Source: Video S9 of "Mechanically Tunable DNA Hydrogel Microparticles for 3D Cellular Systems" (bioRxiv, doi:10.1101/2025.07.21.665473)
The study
The authors make cell-sized gel beads entirely from DNA by linking star-shaped DNA nanostructures (nanostars) inside water-in-oil droplets. They vary the nanostar design, measure the beads' material properties, and place beads coupled to the cell-binding peptide c[RGD] into spheroids of mouse liver fibroblasts.

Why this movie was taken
It is one of a set of time-lapses, one for each of four bead designs. This one shows the "6-arm flexible" design: six-armed nanostars joined by linkers with two extra thymine nucleotides at their centre. Cells and beads were first co-cultured in hanging drops (2 days or overnight), then the spheroid was embedded in alginate for imaging. Yellow: fibroblasts expressing td-Tomato. Red: bead DNA labelled with an ATTO-647 dye. Single-panel confocal overlay; the spheroids were recorded as z-stacks with 1 µm steps, and the paper's related figure shows slices through the bead's equator. The printed clock runs from 0.0 to 13.5 h; 28 frames, so about 30 min apart. Scale bar 20 µm.

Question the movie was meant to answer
What happens, if anything, to the shape and size of a bead of this design among living fibroblasts over several hours?

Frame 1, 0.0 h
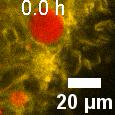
Mouse liver fibroblasts have packed around gel beads made of DNA, building a small tissue with soft, inert "neighbours" about the size of a cell. Each bead is a network of six-armed nanostars held together by base-paired linkers, whose unpaired thymines should make the joints more flexible. The c[RGD] peptide on the bead offers a ligand for fibroblast integrins. In other matrices, integrins couple such ligands to contractile actomyosin, so these cells could pull on, squeeze or indent a bead. Secreted nucleases or uptake could also erode it. Bead shape would therefore report mechanical load, while size and ATTO-647 signal would report compaction, swelling or loss of DNA.

At clock zero the main bead is intact: it is nearly round, about 20 µm across and evenly labelled, so the network shows no obvious dent or hollow despite the earlier hanging-drop co-culture. Td-Tomato-expressing fibroblasts lie along its flank, and a bright cell region just beneath it sends thin processes toward its surface, probably adhesive contacts, although adhesion molecules are not labelled. A second bead, about 11 µm wide, shares its signal with td-Tomato, perhaps because cell material lies over or under it. A faint DNA-positive speck beside the main bead could be a fragment or a small bead.

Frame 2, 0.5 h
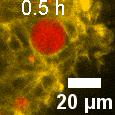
The fibroblast tissue rearranges around the main bead, which keeps its form. The bead and the DNA-positive speck beside it shift together by about 7 µm, while the smaller bead moves only about 3 µm, bringing the two beads roughly 3-4 µm closer. Whole-sample drift alone would move everything equally, so the spheroid is probably also deforming or rotating, perhaps through cell contraction, although settling in the alginate or a changed optical plane could contribute.

The main bead remains about 20 µm wide, nearly round and filled with ATTO-647 signal, giving no sign that the network has been dented or eroded. A thin td-Tomato rim now follows its lower margin, suggesting that fibroblasts spread along the surface rather than pressing in at one point; integrin-c[RGD] binding could support this. The bright cell region beneath has given way to strands around dark spaces, through remodelling or a shifted plane. The smaller bead's narrower, dimmer profile may likewise reflect a different slice, not DNA loss.

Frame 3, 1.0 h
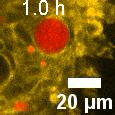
The fibroblasts keep reorganising around a main bead that still holds its shape: its ATTO-647 profile remains round, smooth and evenly filled, about 21 µm across, within measurement error of before. Any load from the cells is therefore too weak or too evenly spread to dent the network visibly, and nothing suggests erosion.

The bead moves only about 2 µm, and the smaller bead now lies 3-4 µm farther from it, undoing the earlier approach. This weakens my suggestion of contraction; tilting, rotation or a changed plane fits at least as well. Two DNA-positive specks now lie near the bead where one was visible. They could be small beads or fragments entering the slice; the bead's intact outline cannot tell these apart, because each speck holds at most about 1% of its volume.

Deeper in the tissue, td-Tomato now lines a dark round space without DNA signal, about 19 µm tall and partly outside the field. It could be a large vacuole, a swollen cell or a fluid pocket. At the spheroid edge, the bright td-Tomato patch has become a ring around a dark centre about 5 µm wide, possibly cytoplasm around a nucleus or a vacuole. The rounded cell margin beyond it is gone, through retraction or refocusing.

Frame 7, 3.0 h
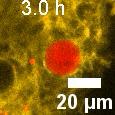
The fibroblast tissue carries the main bead about 15 µm without visibly reshaping it. Movement is slow at first, and over half of it comes in the final half hour. The bead stays about 21 µm wide and filled with ATTO-647 signal, so its network shows no sign of compaction, swelling or DNA loss. Hints of flattening at its outer side stay within the blur and are not evidence of indentation.

The neighbouring DNA-positive speck moves only about 7 µm, widening its separation from the bead by 3-4 µm and shifting its bearing. Tissue rotation or tilt now seems likely, together with local rearrangement or a change in optical plane. Cell traction could contribute, but nothing here isolates it.

Td-Tomato signal closes the dark gap that lay between the bead and the cells toward the spheroid edge, and persists as a rim. Fibroblasts have probably spread onto this face; c[RGD]-integrin binding could help hold them there. The smaller bead's profile shrinks and dims, most simply by leaving the slice.

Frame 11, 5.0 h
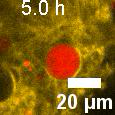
The fibroblasts keep remodelling around a bead that now stays almost in place, so the earlier rapid transport has stopped. The bead jitters by 1-3 µm between time points and ends only 2-3 µm away. It remains 20-21 µm across with full ATTO-647 signal, giving no evidence of swelling, compaction or DNA loss. A slight flattening beside the bright cells at its outer face is within blur and should be followed, not called a dent.

A thin td-Tomato rim recurs around much of the bead but varies in extent, suggesting that cells lie closely against it; whether c[RGD]-integrin bonds hold them there is not shown. The bright cell regions toward the spheroid edge rearrange, through motility or plane changes.

The DNA-positive speck separates by about 6 µm between 3.5 and 4.0 h, then holds its distance, as local tissue shift or tilt would allow. It now resolves into two particles. A dim DNA-positive body also appears deeper in the tissue, probably another bead entering the slice.

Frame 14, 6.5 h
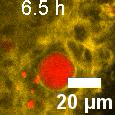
The fibroblast tissue starts carrying the main bead again: it travels about 7 µm, speeding up from roughly 1 to 3-4 µm per half hour. The dim DNA-positive body across the tissue shifts only about 2 µm, so local rearrangement or tilt must add to any sample drift. The bead keeps its rounded outline, about 21 µm across and filled with ATTO-647, showing no clear strain or swelling.

Behind the moving bead, a td-Tomato-poor gap widens under a tent of cell strands, while a thin rim persists along other faces. Cells may be lagging behind the bead there, or a different slice is showing. The large td-Tomato-lined space deeper in the tissue is gone from the slice by 6.0 h. Toward the spheroid edge, td-Tomato now outlines several dark compartments 4-8 µm wide, which could be nuclei, vacuoles or spaces between cells.

More DNA-positive particles, from about 1.5 to 5 µm wide, are visible beside the bead, one brightening near its surface. Plane change or clustering could explain them. Shedding remains possible despite the intact outline, because each particle holds only about 1% of the bead's volume or less.

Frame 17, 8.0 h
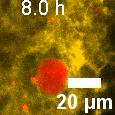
The fibroblasts now surround a bead whose profile may, for the first time, be deforming. Along the axis running toward the spheroid edge the bead narrows by about 1 µm, from 20.5 to 19.5 µm, mostly between 7.0 and 7.5 h, while the perpendicular axis lengthens slightly to about 22 µm. The long-to-short ratio reaches about 1.1, just beyond its earlier scatter. A spherical bead cut off its equator would shrink in both directions, so mild one-sided compression is plausible. Blur, tilt or displacement during scanning could still contribute, and a single slice cannot show whether volume is conserved.

Intense td-Tomato signal appears beside the straighter, edge-facing flank in the last half hour, probably a fibroblast crowding in or entering the slice. Narrowing was already under way, so this cell started it only if it was already pressing from outside the slice. The bead moves about 4-5 µm overall, finally away from that flank and against a neighbouring DNA-positive particle; contact does not establish fusion or budding.

Cell compartments toward the edge lose their outlines by 7.5 h, through remodelling or plane change. The bead's dimmer, mottled ATTO-647 signal at 8.0 h is not evidence of DNA loss on its own.

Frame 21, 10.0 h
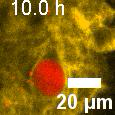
The fibroblasts now hold the bead in a clearly oval shape, which strengthens the case for real deformation. The short axis keeps narrowing to about 18 µm by 9.0-9.5 h while the long axis stays near 22 µm, so the long-to-short ratio climbs from about 1.1 to 1.25; by 10.0 h it eases only slightly, to about 1.2. The long axis leans by some 40° up to 9.5 h, its outer end tipping away from the spheroid edge, then partly rights itself, so the bead or the load on it is turning. Profile area falls only about 5%, favouring shape change over shrinkage, although one slice cannot give volume.

The intense td-Tomato patch spreads and thins by 9.5-10.0 h, yet the oval persists; less intense cell material still borders that flank, so its role remains open. By 10.0 h strands flanking the bead converge above the td-Tomato-poor gap at its pole, making the pocket around it teardrop-shaped. Tension along them could squeeze the bead's sides, but force is unmeasured. A thin rim appears between bead and neighbouring particles at times, giving no support for fusion.

ATTO-647 signal is bright again from 8.5 h, so the earlier dimming was not DNA loss. The bead shifts only about 2 µm, while cells at the spheroid edge keep rearranging.

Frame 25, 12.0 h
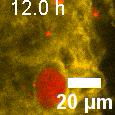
The fibroblast tissue now holds a bead that lengthens rather than narrows further, the strongest evidence so far that the DNA network is being deformed. Its short axis stays near 18 µm, while its long axis grows from about 22 to 24 µm, mostly after 11.0 h, raising the long-to-short ratio from about 1.2 to 1.3. Profile area does not fall and may rise by a tenth, so stretching fits better than erosion, although an already oval bead could also be turning its longer side into the slice, and the label hides part of one pole. The long axis, tilted at 10.0 h, stands roughly parallel to the spheroid margin by 11.5-12.0 h.

At 11.0 h, td-Tomato strands around a dark compartment taper onto the bead's shoulder; by 12.0 h one arches over that pole. Fibroblasts probably load the bead unevenly, but force is unmeasured. Flexible joints need not mean a soft bead: the study's own supplement describes this design as stiff and porous. No td-Tomato signal enters the bead, so cells are reshaping it rather than invading it in this slice.

The bead travels about 6 µm, half of it in the last half hour. A DNA-positive particle beyond the pole then moves about 6 µm the same way, so tissue shift and local deformation probably combine. ATTO-647 falls by about 15% from 10.5 to 12.0 h, over several time points; bleaching, depth or dilution could explain it.

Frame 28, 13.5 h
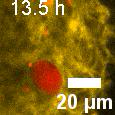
The fibroblast tissue shifts and turns the bead, which ends the movie still oval: about 22 by 16 µm, a long-to-short ratio of 1.4, against a nearly round 21 µm at the start. Its long axis swings by roughly 30°, over 20° of it by 12.5 h, so rotation of the deformed bead or a changing direction of load is likely.

The bead travels about 7 µm, mostly before 12.5 h, and returns to within about 1 µm of where it lay at 10.0 h, whereas the DNA-positive particle beyond its pole shifts only about 2 µm; local rearrangement therefore adds to any drift. The dark compartment at its shoulder disappears by 12.5 h, yet the oval persists, so that contact is not needed to hold it. At 13.0 h a td-Tomato-poor crescent about 4-5 µm deep, bounded by a thin rim, lies at the pole the bead has moved away from, perhaps a pocket the cells have not yet closed.

Profile area falls about 20% after 12.5 h. Both axes shrink by about a tenth and the ratio holds, as an off-equator slice would produce; compaction would also fit. ATTO-647 still fills the bead, without obvious erosion, but stays dim. Fibroblasts again occupy more of the spheroid margin, through spreading or plane change. Sustained cell-driven deformation fits best, although force and volume remain unmeasured.

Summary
Fibroblasts and a DNA gel bead form a mixed tissue in which cells can load their neighbour through contact, perhaps through integrins bound to c[RGD]. From 0.0 to 6.5 h, cells rearranged around the main bead and the tissue carried it, most quickly at 2.5-3.0 h. The bead stayed round, about 21 µm across. From 7.0 h its profile narrowed toward the spheroid edge, to about 19.5 µm at 8.0 h and 18 µm by 9.0-9.5 h, while its long axis stayed near 22 µm. It did not recover: it then lengthened to roughly 24 by 18 µm by 12.0 h and ended at about 22 by 16 µm. Its long axis rocked by 30-40°, back and forth. ATTO-647 continued to fill the bead; a dip at 8.0 h reversed, whereas dimming after 10.5 h lasted. Td-Tomato strands and thin rims changed repeatedly around it, but no cell material entered it. Cell-generated stress on a deformable network fits best, but neither force nor adhesion was measured.

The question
Partly answered. This bead probably deforms from round to oval: its long-to-short ratio is 1.0-1.1 up to 6.5 h, about 1.2 at 10.0 h, 1.3 at 12.0 h and 1.4 at 12.5-13.5 h. A change of slice through a sphere cannot make an oval, although tilt of an already oval bead could change its apparent elongation. In the companion movie of a bead without the flexible linkers, the profile varies but ends at only about 1.1, so the sustained ovality here is not a general product of this imaging. Size is unresolved. Profile area changed by about a tenth or less until 12.5 h, then fell about 20% with the ratio unchanged, which could mean an off-equator slice or compaction; the label also hides part of one pole. The bead remained intact, with no obvious erosion. DNase I digests other nanostar gels within hours [PMC13439265], so strong nuclease attack looks unlikely. One bead, without a cell-free or contractility-inhibited control, cannot establish the cause or a property of the design.

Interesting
1. Deformation appears only after about 6.5 h and persists as neighbouring cells change. At first the short axis points toward the spheroid edge; in other fibroblast spheroids, soft sensors near the edge elongate along the surface, under a contractile skin that blebbistatin weakens [PMC6329783]. Slowly building tissue stress or gel creep could explain the delay. The study's supplement calls this design stiff and porous, so easy yielding should not be assumed from its flexible joints. Confidence is moderate for the timing and low for the cause. Inhibit myosin with blebbistatin, omit c[RGD], then lyse the cells and see whether the bead recoils.

2. DNA-positive particles, about 1.5-5 µm wide, recur beside the bead (1.0, 6.5, 13.5 h). They could be small beads, shed fragments or material taken up by cells. In the study's z-stack of this design, beads of many sizes and small particles lie throughout the spheroid rim, and the authors report that cells break some beads open, so neither origin is excluded. Their presence is fairly certain; their origin is not. Label the main bead with a separate dye, track it in 3D, and add membrane and lysosome markers.

3. A td-Tomato-poor pocket sits at one bead pole under converging strands (6.5-10.0 h), and another opens at the opposite pole at 13.0 h after the bead has moved away from it. It could be fluid, matrix or a non-expressing cell, and the strands might transmit tension. Confidence is low. Stain for membranes, fibronectin and actin, then cut the strands by laser and measure recoil.

